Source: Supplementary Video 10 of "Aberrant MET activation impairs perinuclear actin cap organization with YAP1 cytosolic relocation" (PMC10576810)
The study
The authors use LoVo, a human colorectal cancer cell line that naturally carries a constitutively active form of the receptor MET, and compare it with LoVo cells in which the MET gene was knocked out by CRISPR/Cas9. They examine cell shape, the actin cytoskeleton, the nucleus, motility and the mechanical-signal transducer YAP1.

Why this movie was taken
It is part of a test of how the cells depend on the stiffness of what they grow on. MET-knockout cells were seeded over a layer of 0.6% agar, which prevents adhesion, and filmed in an IncuCyte from the day after seeding. A companion movie shows the cells with active MET. Single panel, greyscale transmitted-light images; no fluorescent marker is shown. One image every 4 h; the printed clock runs from 0d 0h 0m to 6d 20h 0m (the supplement states 7 days 16 h in total). Scale bar 400 µm; the field is 1.75 x 1.29 mm.

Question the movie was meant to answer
What do MET-knockout cells do over about a week when they cannot attach to a stiff surface, and does their number, size or arrangement change?

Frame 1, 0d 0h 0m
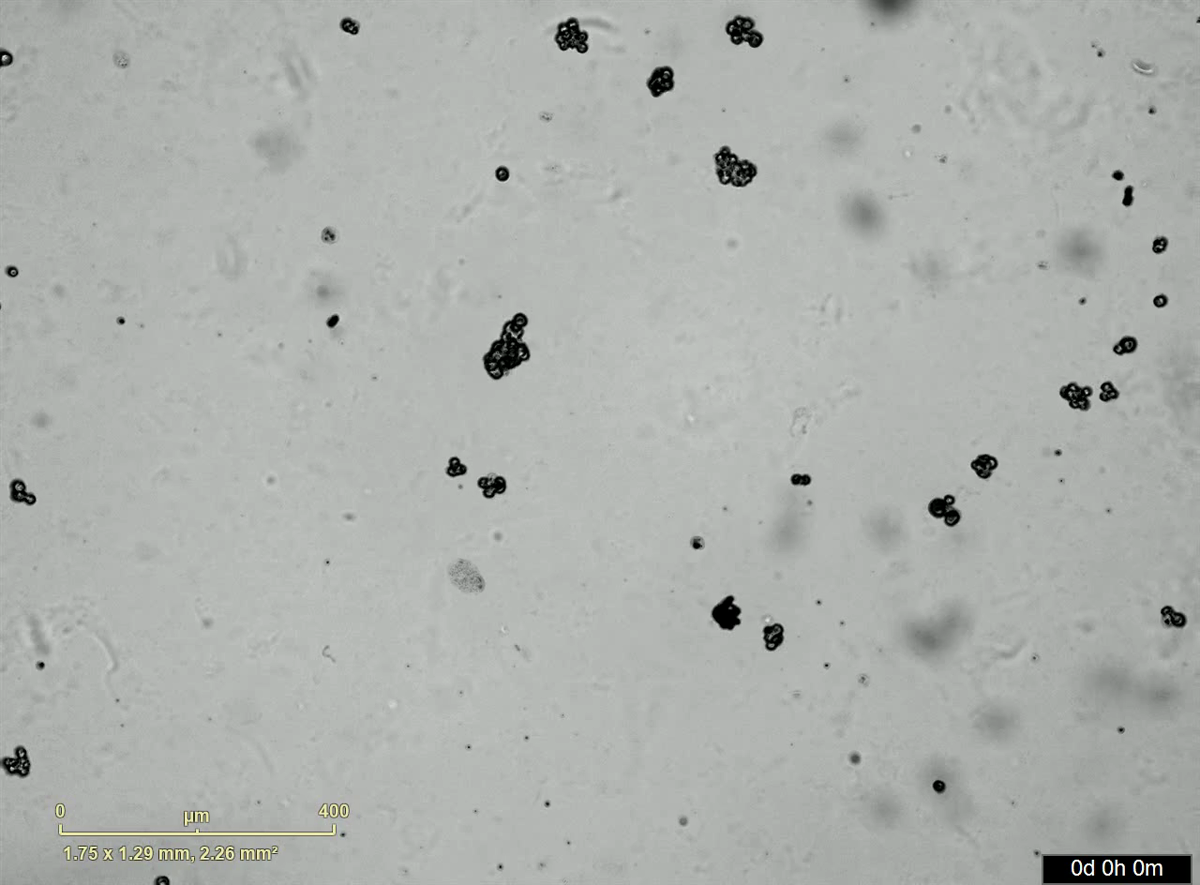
LoVo cells are colorectal carcinoma cells that, on a stiff surface, anchor through integrins, pull on the substrate with actomyosin and spread. In many epithelia that tension helps keep YAP1 in the nucleus and supports growth, whereas loss of anchorage can stop proliferation or trigger anoikis, a form of apoptosis. Active MET can supply survival and motility signals through the PI3K-AKT and MAPK pathways. These cells lack MET, and the non-adhesive agar also removes their foothold, so the film tests whether they can persist, divide or assemble using only cell-cell contacts.

One day after seeding, the cells are unanchored: each is a rounded body of roughly 20 µm, with no visible lamella or protrusion. They sit singly, in pairs, or in loose clusters of up to perhaps 15-20 cells. Individual outlines remain distinct and cluster edges are lobed, so the cells hold together but have not compacted into smooth spheroids. Cadherins probably provide that adhesion, though one frame cannot say whether the clusters arose by collision, incomplete dissociation or division. One clump is uniformly dark, perhaps denser or dying, and scattered small particles may include dead-cell fragments; transmitted light alone does not establish viability. Blurred shadows may be further cells or clusters outside the focal plane, so counts here are a minimum.

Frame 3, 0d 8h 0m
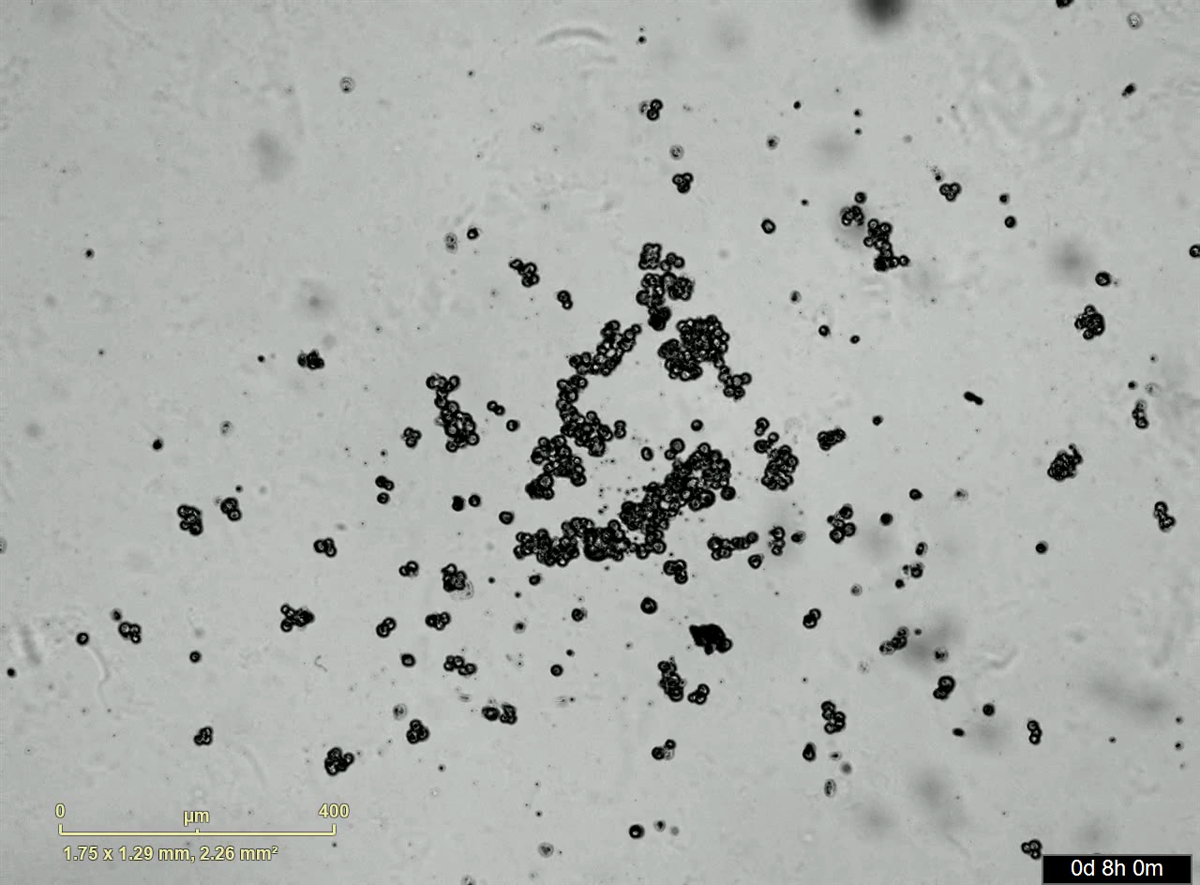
The unanchored cells are being gathered together and are joining where they touch. At 4 h many more singles, pairs and small clumps lie across the field. By 8 h much of this population has converged into chains and irregular rafts of dozens of cells around open gaps, while the upper periphery has thinned. A several-fold rise within 4 h is far too fast for division, so the cells must have come from outside the field or focal plane. They remain round, without visible protrusions, and small debris collects among them, so passive transport by fluid flow or settling down a dished agar surface is more likely than crawling.

Cell-cell adhesion, probably through cadherins, may then hold the neighbours together. Individual outlines remain distinct, so contractile compaction has not visibly followed. Several blurred shadows I suggested might be cells keep their positions while the cells move, so they are more likely fixed marks.

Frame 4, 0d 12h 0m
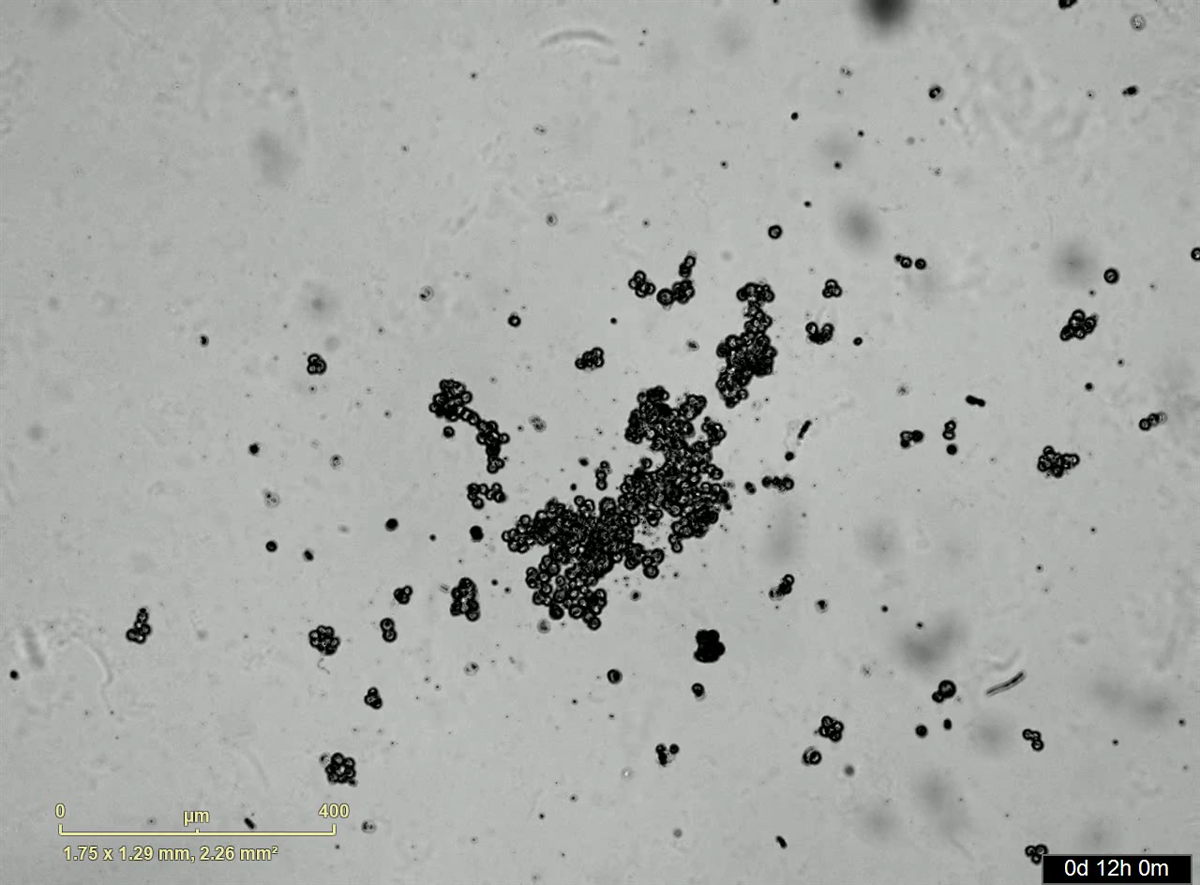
The cells have gone from an open network to one large aggregate, by existing clusters drawing together rather than by visible growth. The chains around the central gap have closed in and joined the lower raft, making a mass roughly 400 µm along its longest axis. Singles and small clumps around it are fewer, so the raft probably grew by recruiting them, although some may have left the field. Four hours is too short for division to account for this.

Continued inward drift probably brings the clusters into contact, and cell-cell adhesion then retains them. Darker central zones suggest that cells now overlap in more than one layer. The edge is still ragged, with round cells individually visible, so the contacts hold without the cortical tension and junction expansion that would smooth the mass into a spheroid. Two sizeable clusters remain separate nearby. The uniformly dark clump has become rounder and lobed but has not joined; its viability remains unclear.

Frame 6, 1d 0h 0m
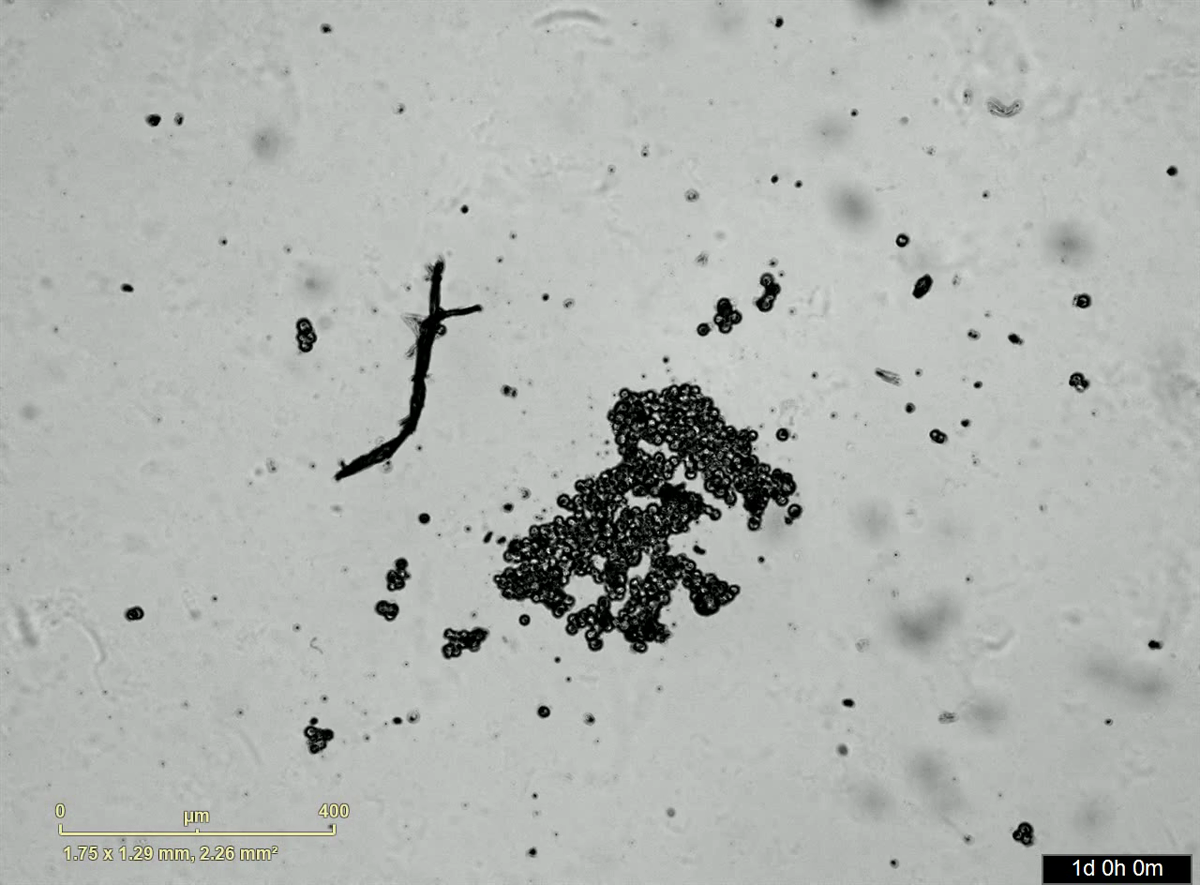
The raft has taken in most of its neighbours and is now rearranging internally without rounding up. By 20 h the two sizeable clusters nearby were gone as separate bodies and few small clumps remained, so recruitment probably explains most of the raft's enlargement. Some divisions could occur in 12 h, but none can be identified here. The dark clump has probably joined too, since a similarly dark patch now lies within the raft.

Between 20 h and 24 h the raft changes outline, a tapered arm shortens and gaps shift position. Its cell-cell contacts therefore seem to hold the sheet together yet let parts pivot or slide. Cells along the upper part pack closely with a somewhat smoother edge, but individual round outlines persist and there is no spheroid, so strong actomyosin-driven compaction is still not evident. A large inert fibre enters, travels hundreds of micrometres and turns within 4 h, which supports passive transport, so drift may cause some of this reshaping.

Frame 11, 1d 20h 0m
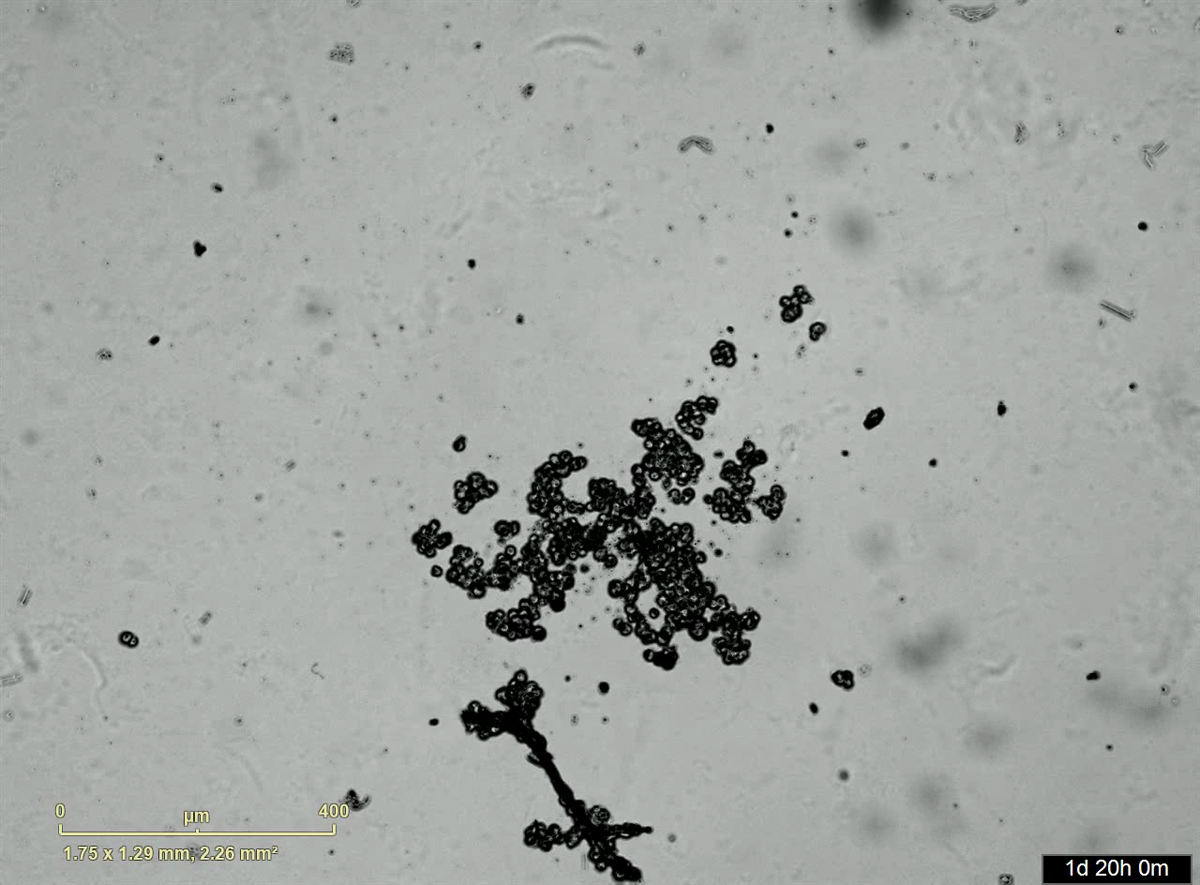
The raft has come apart into smaller clumps, showing that the MET-knockout cells adhere too weakly to keep a large sheet intact when it is disturbed. Through 1d 12h the raft stayed largely connected, narrowing and closing some gaps, though a cleft was opening between its lobes. By 1d 16h the drifting fibre lay across its lower edge and the raft had split. Four hours later the fibre had moved away carrying clusters of round cells, while the remaining raft was an open array of clumps. The collision, or the flow that moved the fibre, probably supplied the force.

Many clumps survive as tight groups, so cadherin contacts within them may be stronger than those bridging between them. This qualifies my earlier view that contacts hold the sheet together: they did so only under gentle drift. Cells on the fibre remain round, so they may be stuck or snagged rather than spreading through integrins. No clear increase in cell number is visible, although overlap and losses could mask some division.

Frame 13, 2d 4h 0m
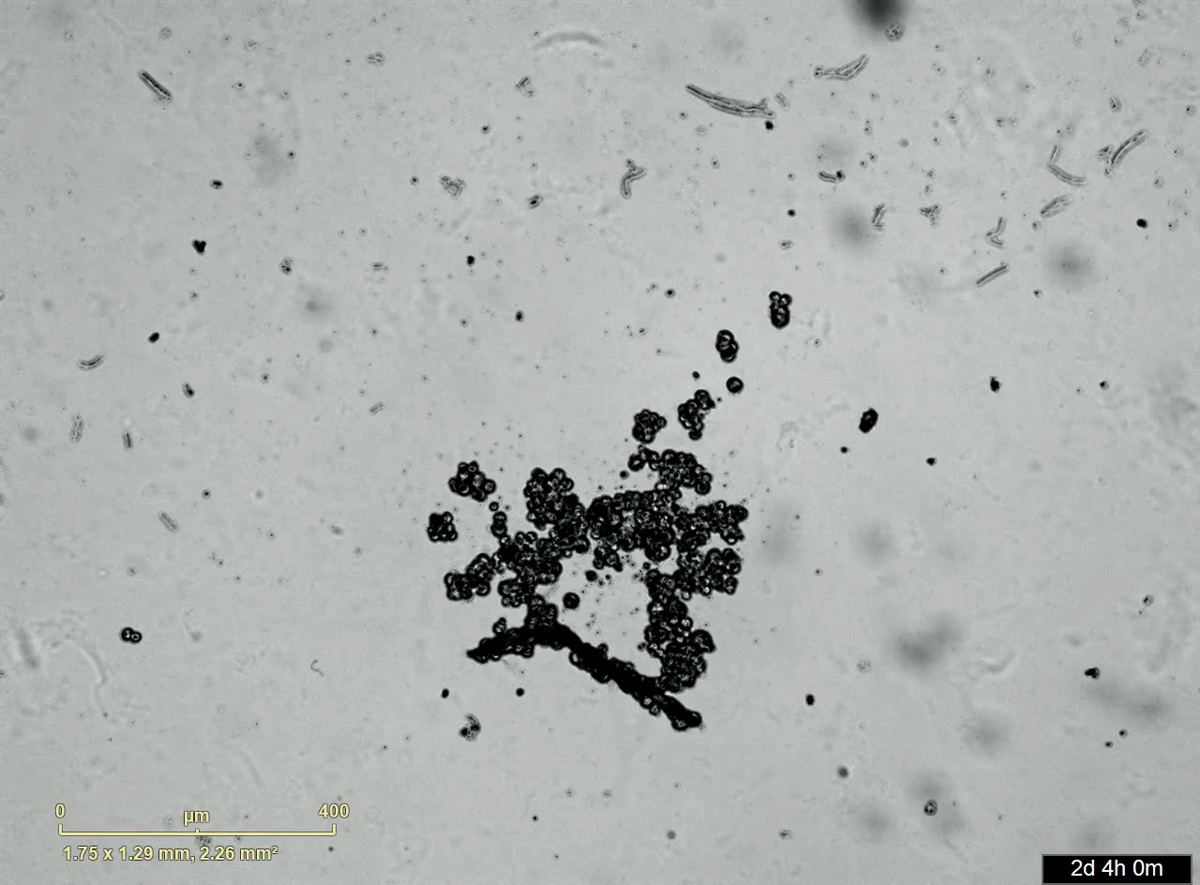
The MET-knockout raft is joining up again, so its break-up was reversible. By 2d 0h the cell-laden fibre has drifted back against the lower clumps. By 2d 4h the clumps have merged into thicker arms, and together with the fibre they enclose a gap. Fluid drift probably restored contact and cell-cell adhesion then held it. Fusion within 4-8 h fits such gathering better than growth, and no clear rise in cell number is visible.

Some clumps have also tightened: the small detached ones have shorter, rounder outlines, which could reflect modest cortical contraction or simply tumbling. Round cells still stand out at every edge, so there is no smooth spheroid.

On the fibre, bulging clusters give way between 2d 0h and 2d 4h to a closer coating. The cells may be gaining integrin attachment to this stray solid support, although rotation of the fibre could look similar. If they are attaching, this part of the aggregate is no longer fully unanchored, which weakens my earlier suggestion that these cells were merely snagged.

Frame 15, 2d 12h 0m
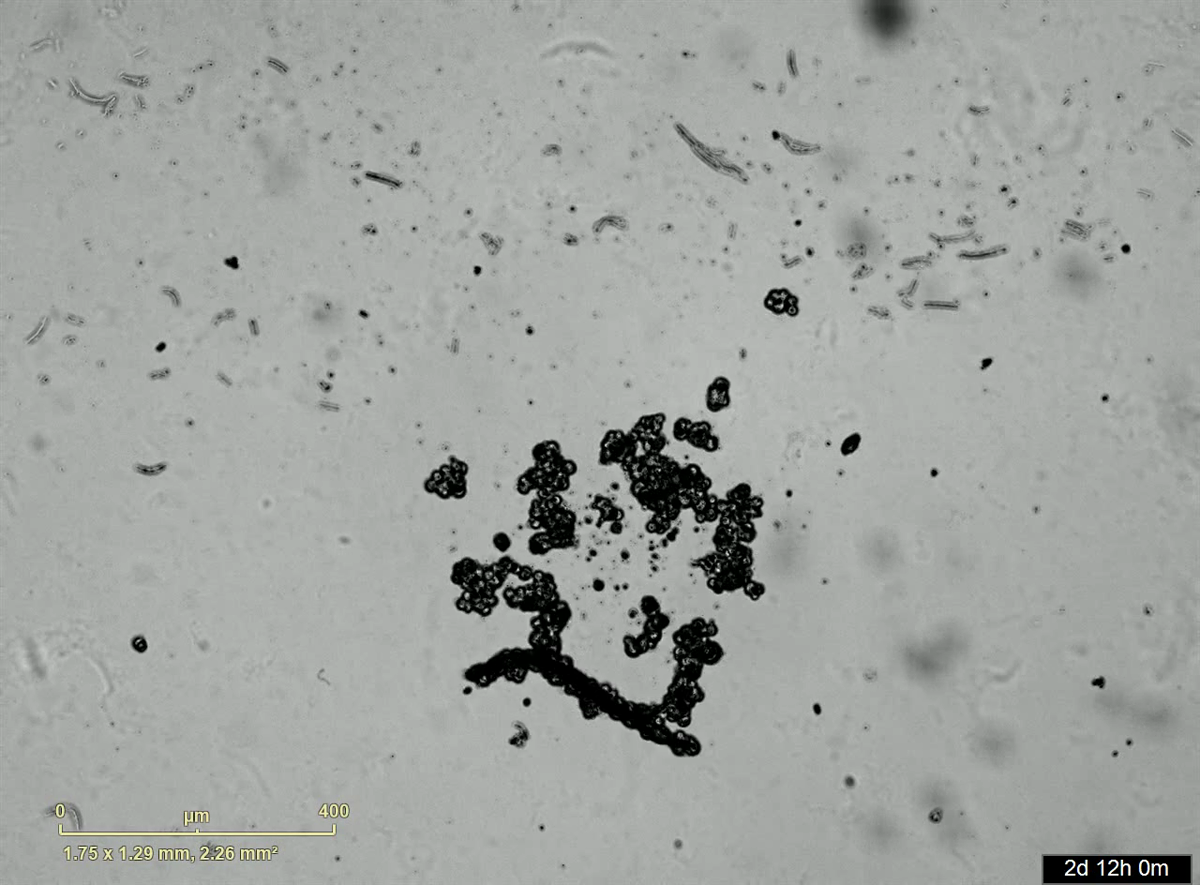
The MET-knockout aggregate has opened up again. Its clumps keep breaking and remaking contact instead of consolidating. By 2d 8h the joined arms had separated into several clumps around a wider gap. By 2d 12h the right-hand clump had linked to the upper mass, and a left-hand arm had reconnected to the cells on the fibre. The fibre barely moved, so a collision is not needed to split the raft. Gentle flow or plate movement is probably enough, which suggests weak bridges between clumps, while contacts within many clumps survive.

More small, dark particles lie in the gap. They may be fragments of dying cells, consistent with some anoikis, but debris could also have been uncovered or swept there. No clear rise in cell number is visible.

The fibre keeps its cell coating, yet round cells still bulge from it, so any integrin attachment has not produced obvious spreading. A detached upper clump alternates between compact and open outlines, favouring tumbling over the contraction I suggested earlier.

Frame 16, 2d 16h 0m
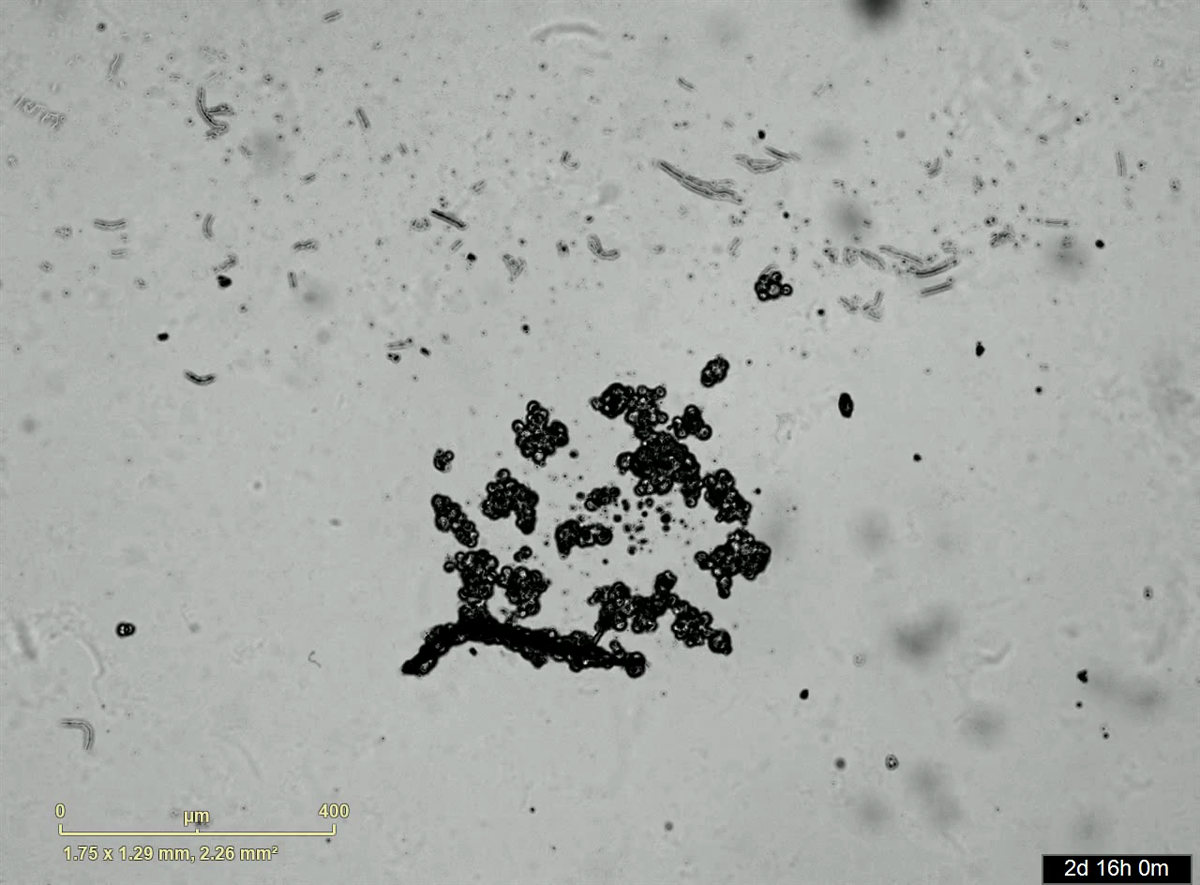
The MET-knockout aggregate has loosened further, into about a dozen clumps around a shared centre. It breaks at the narrow bridges rather than within the clumps, again pointing to cohesive groups joined by few contacts. The right-hand clump has lost its link to the upper mass, and the left column has apparently divided in two. The fibre has turned only about 15 degrees with its cell coating intact, so a small rotation or gentle flow was probably enough to strain the bridges. The arm at its right end now lies largely alongside it, joined by a thin, straight strand. This strand is most likely the fibre's own side branch, which leaves the fibre at the same place when it was still bare, so the cells are clinging to it and it is not a cell protrusion.

Small, dark, rounded bodies remain grouped in the central gap despite this rearrangement. Their persistence makes debris merely passing through less likely, and they may be apoptotic fragments, although convergent flow could keep older debris there. The cells stay round, with no clear increase in number or compaction.

